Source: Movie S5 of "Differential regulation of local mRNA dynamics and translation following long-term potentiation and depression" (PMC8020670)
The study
The authors label endogenous mRNAs in living cultured rat hippocampal neurons (about 3 weeks in vitro) with molecular beacons, film them in dendrites, and test how their movement and translation behave at rest and after synaptic plasticity is induced.

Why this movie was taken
It is part of the basic description of beacon-labelled mRNA puncta in dendrites, before any plasticity is induced. The beacon targets Camk2a mRNA; it carries a fluorophore and a quencher and fluoresces when it binds its target, so each punctum reports labelled mRNA. The dye is probably Atto647N, but this is not stated for this movie. It is a single small panel in grey, apparently with inverted contrast (signal dark on a pale background). The paper's beacon imaging is in epifluorescence at 1 frame per second for up to 20 min, with 130 nm pixels; whether this cropped clip keeps that timing and scale is unsure. The file appears to repeat frames. No clock or scale bar is visible in the frames seen.

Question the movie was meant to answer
How do the labelled puncta behave over time in position, number, size and brightness?

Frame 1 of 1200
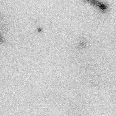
Hippocampal neurons send some of their mRNAs far out into their dendrites, so proteins can be made near the synapses that need them. Camk2a is a classic case: its transcript encodes the alpha subunit of CaMKII, a kinase central to synaptic plasticity. From other work, such mRNAs associate with RNA-binding proteins in granules, which motors carry along microtubules in runs, often in both directions, separated by long pauses, and many are translationally repressed until released. Here a beacon lights up on binding Camk2a mRNA, and the resting neuron is filmed to learn whether labelled particles stay put, travel, merge, split or change brightness.

At the start, Camk2a signal is sparse and uneven. One compact punctum stands alone, consistent with a single mRNA or a small granule. A fainter, broader patch is probably a particle or process out of focus. The strongest signal is an elongated streak ending in an intense spot, perhaps several mRNAs clustered along a stretch of dendrite, though brightness alone cannot count copies and beacon trapped in vesicles could look similar. More signal lies at the opposite edge. The dendrite itself is unlabelled, so which puncta share a branch is unknown, and one frame cannot separate paused from moving particles.

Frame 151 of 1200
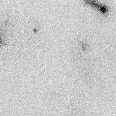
One labelled Camk2a particle travels fast along the dendrite while another stays local. The traveller enters from the side of the edge signal by frame 11, pauses, then runs past the original punctum between frames 21 and 25. By 37 it has crossed most of the field; it turns back by about six spot widths through 47, turns again and is gone by 53. A pause, fast runs and two reversals on one line fit a granule pulled by opposing motors on microtubules, and argue against free-floating debris, though a beacon-loaded vesicle could move the same way. Its course runs through the punctum's site, so both probably share a dendrite; which way the soma lies is unknown.

The encounter leaves the punctum in place and no brighter, so passing close by does not make the two join. The punctum wanders on its own: it slips about two spot widths toward the edge signal between 95 and 109, comes partway back by 121, and slips again by 141, alternating between sharp and diffuse. The streak and patch drift together by less than one spot width, so this is short-range, reversible movement of mRNA on a loose tether or under brief motor pulls.

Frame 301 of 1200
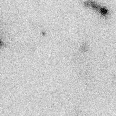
The original Camk2a punctum creeps back to the stretch of dendrite where it began. It moves away from the edge signal by a little under two spot widths, mostly before frame 245, then nearly halts. The streak and patch shift by less than half a spot width, so drift alone cannot explain it. Because the creep undoes the earlier slip toward the edge signal, the mRNA still looks confined, perhaps on a flexible tether, on a structure that itself moves, or with short motor runs in both directions blurred into a slow creep.

A second, much brighter particle crosses the whole field between frames 229 and 239, running away from the edge signal without a visible pause or turn. It passes the slow punctum between 231 and 233, and neither is stopped or changed. A sustained run like this fits one set of microtubule motors staying in control. Its signal is more than twice that of the punctum, which could mean more mRNA copies, a sharper focus or a vesicle full of beacon.

The punctum stays compact, with no split or fusion. The streak keeps its shape and bright end, consistent with a stable mRNA cluster or with an immobile deposit that binds beacon.

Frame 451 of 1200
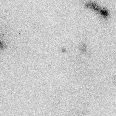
The slow Camk2a particle changes from creeping to stepwise transport. Through frame 401 it barely advances; it then jumps nearly two spot widths between 417 and 419, slips back about one by 425, and steps forward again by 439, ending about five spot widths from where it lay at 301. The streak and broad patch shift only slightly, so this is not drift. Jumps, a backward slip and new pauses favour a granule whose motors engage intermittently on microtubules, though a beacon-loaded vesicle would look the same. The particle stays single. It looks paler and softer at the end, from leaving focus or from losing labelled mRNA.

Another particle, far more intense and elongated, crosses the whole field between frames 377 and 383, running toward the edge signal, the opposite way to the bright crossing at 229–239. It passes the slow particle between 379 and 381 without stopping it or joining it. Fast runs in both directions along one line fit a dendrite in which kinesins and dynein, or microtubules of mixed polarity, carry cargo both ways. Its stretched shape is probably movement during the exposure.

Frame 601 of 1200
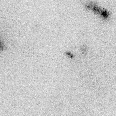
Two Camk2a particles meet and stay together. The slow particle first holds its place through frame 499, advances about two spot widths by 517, then edges partway back by 585. A traveller appears on the edge-signal side at 501, hesitates, overtakes the slow particle between 509 and 511, and is gone by 517, so this encounter does not join them.

Another particle enters from the far side at 545 and shuttles to and fro, as a cargo pulled by opposing microtubule motors would. It touches the slow particle's site at 551, backs away, returns at 561, crosses by 563, and returns to the far side by 573. It then runs far past the site toward the edge signal by 579 and turns back. By 587 it reaches the slow particle and stops. No separate particle leaves through 601, and the combined spot carries slightly more than the summed signal of the two, so both are probably still there. Several contacts without capture, then a lasting one, suggest that joining needs adhesion between the RNA-protein assemblies or a shared docking site, not closeness alone.

From 595 the spot is elongated, with two peaks. It shifts forward about one spot width and starts back without coming apart, so the particles are held side by side rather than fully blended.

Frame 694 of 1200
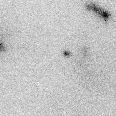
The joined Camk2a particles stay together in one stretch of dendrite, and their double signal gradually narrows. The pair shifts by less than its own length between frames 601 and 617, then only jitters, while the streak hardly moves, so long-range transport has paused here. The elongated shape, often with two peaks, persists through about frame 665, which rules out blur from one fast-moving particle and fits two granules lying side by side.

By 694 one peak dominates, with only a faint shoulder. The total signal of the spot stays the same throughout, at the level reached when the traveller joined. One granule leaving or dimming should have lowered it, so the two have more likely drawn closer than the microscope can resolve, or turned to lie behind one another. This is what a lasting association looks like; whether the two assemblies mix their contents cannot be seen.

A faint, broad haze grows beyond the patch toward the end, probably out-of-focus material rather than newly arrived mRNA.

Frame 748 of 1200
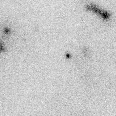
The joined Camk2a particles contract into one compact spot that stays in the same stretch of dendrite. Through frame 707 the signal is still elongated. By 711–712 it is round and more intense at its peak, about one spot width further on, the side where the fainter shoulder lay. The total signal does not change, only its spread, so loss or dimming of one particle does not explain the rounding. The two granules have most likely drawn together within the limit of resolution and now behave as one particle. One image spot still cannot show whether they mixed into a single assembly or only adhere tightly.

The spot then edges back through frame 739 and forward again by 748, while the streak stays fixed. This is real but confined movement, as expected of a tethered granule or one pulled briefly by opposing motors.

At 748 another particle appears beside the far edge signal, absent at 739. It is first seen at the very edge of the field, and the edge signal persists, so it probably arrived by transport rather than relocating from that signal. The faint haze wanes, consistent with out-of-focus material.

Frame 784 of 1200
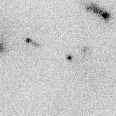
A second Camk2a particle switches from pausing to running, moving away from the edge signal and toward the confined granule. It stays beside the edge signal through frame 766, starts moving by 772, covers several of its own widths by 778, then advances less by 784. This pause, fast run and slower advance fit a granule whose motors engage on microtubules. Its course points roughly at the confined granule, so the two probably share a dendrite, although a beacon-loaded vesicle could move the same way.

At 778 and more clearly at 784, a faint tail extends ahead of the runner. It may have moved forward during the exposure, or it may follow a dimmer particle; this is not evidence of a split.

The confined granule slips back about one spot width by 766, then returns slightly past its starting point by 784 while the streak stays fixed. It remains compact, so this is short-range, reversible movement, either on a flexible tether or through brief pulls by opposing motors. The two particles have not met.

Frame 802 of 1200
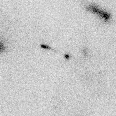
The second Camk2a particle pauses again and then resumes its run toward the confined granule. Its brighter end barely moves through frame 793, jumps about two spot widths by 796, then advances in smaller steps through 802, roughly halving the gap. This stop-and-go fits motors that engage intermittently on microtubules.

The faint tail ahead of it persists through the pause, so my earlier explanation of forward movement during exposure no longer fits. The tail travels with the particle and changes shape: it ends in a small knot at 799, and by 802 it is fainter while the main body is elongated. Dimmer mRNA moving in tandem could produce this, as could a flexible assembly pulled from its leading end. A tubular, beacon-loaded endosome is another possibility.

The confined granule holds nearly still, then slips less than one spot width toward the runner over 799–802, while the streak scarcely moves. That resembles its earlier short excursions, so attraction need not be involved. The two particles remain separate.

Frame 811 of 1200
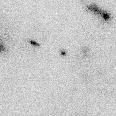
The second Camk2a particle stalls short of the confined granule and then reverses toward the edge signal. Its body holds nearly still through frame 808, and by 811 it has run back about two spot widths, reopening the gap. This reversal fits opposing microtubule motors competing for one cargo, and it argues against free-floating debris.

The faint tail changes sides before the reversal. The tail toward the confined granule shortens from 803 and is gone by 808, when a faint extension points back toward the edge signal, the direction the particle then takes. This favours a flexible assembly, or a tubular beacon-loaded endosome, pulled from whichever end leads. Dimmer mRNA moving separately in tandem fits less well, though the extension is close to the noise.

The confined granule slips about one spot width the same way, blurring around 805–808 and sharpening again by 811. The streak stays fixed, so this is not drift, and the unequal shifts suggest the two particles move separately.

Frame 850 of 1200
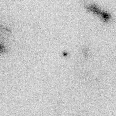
The second Camk2a particle turns its reversal into a sustained run and probably leaves the field. It covers similar distances from 811 to 817 and from 817 to 824, advances less by 831, and is gone by 837. This steady retreat after the earlier stop-and-go fits one set of microtubule motors staying in control, for a granule or a beacon-loaded vesicle alike. It passes clear of the edge signal, which persists, so it did not merge with it. It shortens and then turns pale and diffuse from 824, more likely through leaving focus than losing mRNA.

The confined granule shifts slightly toward the runner by 817, then edges back the other way by 837, ending less than one spot width from where it began. It stays compact while its neighbour departs, which supports independent movement and local anchoring.

At 850 a faint, thin streak lies near the exit point, along the runner's course. It may be the same particle returning or another passing, but it is close to the noise.

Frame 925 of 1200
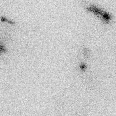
The confined Camk2a granule breaks out of its local site and makes a fast run, so the anchoring I inferred earlier was only temporary. The run begins around frame 851; by 863 the granule has moved about four spot widths away from the edge signal, then advances in shrinking steps and stops by 887. It holds there, with only slight jitter, through 925. The streak barely shifts, so this is not drift. It can be followed step by step as one spot, so replacement by another particle is unlikely. A rapid start followed by a new pause fits release from a tether and brief motor engagement on microtubules.

The granule travels as one compact spot, keeps all its signal and leaves nothing visible behind. The two particles that joined earlier therefore move as a single cargo, which is stronger evidence for a stable union than lying close together, although tight adhesion and true mixing still look alike. Its softening by 925 comes without signal loss, so it is a focus change rather than mRNA loss.

At 925 an elongated particle with a tail toward the field's interior appears near the earlier exit point. It resembles the second runner, so it may be that particle returning, or another.

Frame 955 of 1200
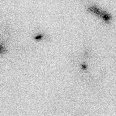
A Camk2a particle enters from near the earlier exit point, reverses, pauses only briefly and then makes a second run inward. Its tail at frame 925 pointed into the field, and it advances that way through 935, turns back by 937 and keeps backing outward to about 947. It then turns once more and covers about six spot widths by 955, roughly toward the resting granule. Repeated reversals on one course fit opposing microtubule motors. The second runner may have returned, but this course lies about one and a half spot widths to the side of the one it left on. It has switched to a parallel track in the same dendrite, or it is a different particle.

The particle also changes shape. It is stretched and pale at 935, still elongated at 941, and shorter with a more intense peak by 949. A flexible assembly relaxing could concentrate the same labelled mRNA, but a return to focus could contribute, so new mRNA need not have joined. At 951, during the run, it is stretched again, yet it is fairly compact by 955, so displacement does not always bring a long tail. A tubular endosome remains possible.

The other granule only jitters, so its pause continues independently.

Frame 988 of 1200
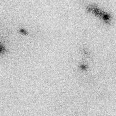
The returning Camk2a particle switches back and forth before making a fast run outward, as expected when opposing microtubule motors compete for one cargo. It edges inward by about its own length through frame 966, slips back to where it began by 971 and swings out nearly two spot widths further by 973. It is back inward, past its starting point, by 977. By 983 it has retreated more than three spot widths toward its earlier exit point, and it continues more slowly through 988. The streak holds still, so this is transport, not drift.

The particle's shape also changes: broad at 961–966, compact at 971, stretched along its course during the swing at 973–975, then tailed at 977. That tail points inward just before the outward run, and by 988 the brighter end leads with a fainter end trailing, so my suggestion that the tail marks the end being pulled does not hold reliably. Stretching between opposing motors, or drag on one end, could deform a flexible assembly or tubular endosome. Its paling from 983 probably reflects spreading or defocus, not mRNA loss.

The other granule only jitters and softens slightly, still paused.

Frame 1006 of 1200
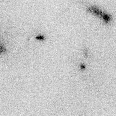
The returning Camk2a particle reverses again, makes one short inward run and then stalls, which fits a brief win by one set of opposing motors. It creeps inward through frame 991, covers about three spot widths by 994, then barely shifts through 1006 while the streak stays fixed.

The paused particle keeps changing shape. It is compact at 997, extends an inward tail at 1000, rounds up by 1003 and is elongated again at 1006. Because the body holds still, motion blur of a running particle cannot explain this. A flexible assembly or tubular endosome tugged at one end could, as could dimmer mRNA moving alongside. Its stronger peak from 994 supports defocus or spreading, not mRNA loss, as the cause of its earlier paling.

A very faint speck, first seen behind it at 991, advances along a similar course and may be closing in by 1006. It is close to the noise, but predates the jump, so the run probably did not shed it. The other granule sharpens but stays paused.

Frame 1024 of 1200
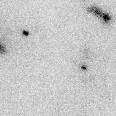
The returning Camk2a particle ends its stall with another outward run, so control passes back to the motors pulling it toward its earlier exit point. It stays within about half a spot width through frame 1018, then moves a little over one spot width by 1021 and somewhat further by 1024, while the streak stays fixed. No approach by the other granule precedes the switch, which fits a change within the particle's own motor set.

Its shape changes mostly during the stall: a side lobe at 1009, elongated at 1012, rounder by 1015–1018. It lengthens slightly along its course at 1021, yet is most compact and sharp at 1024, after its largest step. Stretching is therefore not a steady feature of running; a flexible assembly may compact once opposing pulls ease, although a tubular endosome turning or better focus could look the same.

The faint speck is not distinguishable from 1009. It could have joined the particle, left focus or been noise. The other granule only jitters.

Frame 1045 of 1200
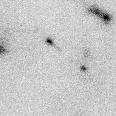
The returning Camk2a particle gradually loses its outward drive and then makes a strong inward run, as expected if opposing motors on one cargo hand over control. Its outward steps shrink through frame 1031, it barely turns back by 1035 and 1038, and its steps then grow to about one and a half spot widths by 1041 and more than three by 1045. The streak stays fixed, so this is transport. The run cuts the distance to the other granule by about two-fifths, but that granule only jitters and softens.

The particle lengthens as it turns. By 1038 a thin, faint extension points inward while the body has hardly moved, so motion blur cannot explain it. A longer one leads the body at 1045. Here the tail does precede and match the run, so pulling on the leading end of a flexible assembly or tubular endosome remains plausible, even though the tail at 977 failed to predict direction. Dimmer mRNA moving just ahead is also possible.

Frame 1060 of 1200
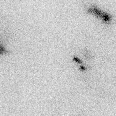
The returning Camk2a particle first stalls, then makes its longest inward step yet and ends almost beside the resting granule. Its inward step fades by frame 1047, and through 1057 it only shuffles back and forth by up to about half a spot width. It then covers more than four spot widths by 1060, while the streak stays fixed. Opposing motors in near balance, followed by one set taking over, would explain this, although replacement by another particle between samples remains possible.

The thin extension seen at 1045 fades by about 1050 as the body becomes compact and intense. Retraction of a flexible assembly or tubular endosome fits this; a separate dimmer mRNA ahead would also have had to vanish. The particle is elongated and paler at 1060, from stretching or motion during the exposure.

The resting granule barely shifts, so the traveller closed the gap, which strengthens the case for a shared dendrite. A narrow gap still separates them: they have come close, not fused.

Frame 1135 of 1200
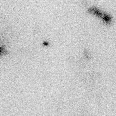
The bright traveller passes the resting Camk2a granule without joining it. Around frames 1063–1065 it lies alongside on one flank, with both spots still partly distinct, and by 1067 it emerges on the far side. The traveller remains the brighter and longer of the two, and the granule keeps its site and its usual brightness, so they did not swap roles or merge. By 1073 the traveller is about four spot widths beyond; by 1085 it is at the field's edge and by 1097 it is gone. Cargoes on parallel microtubules in one dendrite could pass this way. With the joining seen earlier, this shows that contact alone does not decide whether two particles stay together.

The granule left behind shifts by less than one spot width through 1127. It then runs about ten spot widths back toward the edge signal by 1135. It is seen as one compact spot at each step along the way, at much the same brightness, and the streak and patch hold still, so its identity is well supported. Release from its site and a motor-driven run in the reverse direction explain this. The particles that joined around 587 thus reverse as one cargo, with nothing left behind.

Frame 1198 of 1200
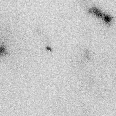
The remaining Camk2a particle stops running outward, holds a local position and then reverses inward, so it too alternates between pauses and short runs in both directions. It moves a little over one spot width toward the edge signal by frame 1145, then only jitters through about 1193. By 1198 it has covered about two spot widths the other way, passing its position at 1135, while the streak stays fixed. Temporary anchoring or balanced opposing motors, followed by one set taking over, would explain this, for a granule or a beacon-loaded vesicle alike.

The particle lies elongated roughly along its later course during much of the pause and is more compact by 1177, so stretching does not require a run. Around 1151 it briefly shows two abutting peaks, so the two joined particles may still be distinct bodies held together rather than one blended assembly. They do not come apart.

The site the granule left stays empty, as expected if the granule followed through its run is the particle seen here. At rest, then, this neuron shows mobile Camk2a particles alongside an unmoving streak. The streak could be a persistent mRNA cluster or simply a deposit that holds beacon, since nothing here ties it to the moving particles.

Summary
Hippocampal neurons carry Camk2a mRNA into dendrites, where local translation can supply CaMKII near synapses. From other work, motors move dendritic mRNAs along microtubules in both directions, in runs separated by rests [PMC10946522]. Here the moving particles keep to one narrow, dendrite-like band and alternate between confinement and transport, while a brighter streak off that band only drifts slowly with the broad patch.

A compact particle wanders locally, then steps forward by 417–439. Brighter travellers pass it without stopping: one moves through at 11–53 with two reversals, others cross one way at 229–239, the opposite way at 377–383, and past it at 509–511. Another shuttles across it from 545, and at 587 reaches it and stays. The double signal narrows to one spot by 712, runs as one cargo at 851–887, rests, and runs back at 1127–1139. A different particle runs in from 772, reverses and leaves by 837. A similar one enters at 925, reverses repeatedly, passes the resting granule at 1061–1067 and is gone by 1097. Opposing motors would explain the reversals, although the movie shows neither motors nor microtubules.

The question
Position is clearest: particles pause, run and reverse well beyond the drift of the streak. Number changes as particles enter and leave, and once when two become one at 587. There the signal rises to slightly more than the sum of the two and stays near that level as the spot shrinks, moves and reverses, so a lasting union is well supported. It is probably the Camk2a:Camk2a fusion event for which the authors name this clip. Whether contents mix is not resolved, and two peaks reappear briefly near 1151. No split is demonstrated. Size and shape change, with tails forming and disappearing (784–808, 997–1006, 1038–1050). Brightness varies with focus, and mRNA copy number cannot be read from it. If the pixel size and one frame per second hold, the fastest crossings reach about 2 to 2.6 micrometres per second, above the mean of about 1.0 to 1.3 reported for other dendritic mRNAs [PMC10946522]; timing is unconfirmed, so this is only a guide.

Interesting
1. Contact does not decide union. The same pair meets at 551 and crosses at 563 without staying together, then joins at 587, while another traveller passes the joined granule at 1063–1065. Adhesion between RNA-protein assemblies, a shared docking site or the choice of microtubule track could decide. The difference in outcome is clear, its cause is not. Differently tagged Camk2a mRNAs with an RNA-binding protein and microtubules labelled would test it.

2. Particles change shape while paused (997–1018, 1145–1177), and tails predict direction inconsistently (977 versus 1038–1045). They could be flexible mRNA assemblies, tubular beacon-loaded endosomes or close neighbours. The shape change is fairly certain, its cause is not. An endosome marker in a second colour would help.

3. Moving and unmoving signal may differ in kind. In the paper's GFP-beacon movie, where the beacon lacks its target, nearly all puncta stay put, while the Camk2a-beacon movie has many moving puncta in its dendrites. The two use different dyes, so the comparison is imperfect, but it supports the moving particles as target-dependent. The streak, constant throughout, could be anchored mRNA or a nonspecific deposit. Single-molecule FISH on the same field, with a synapse marker, would separate these.

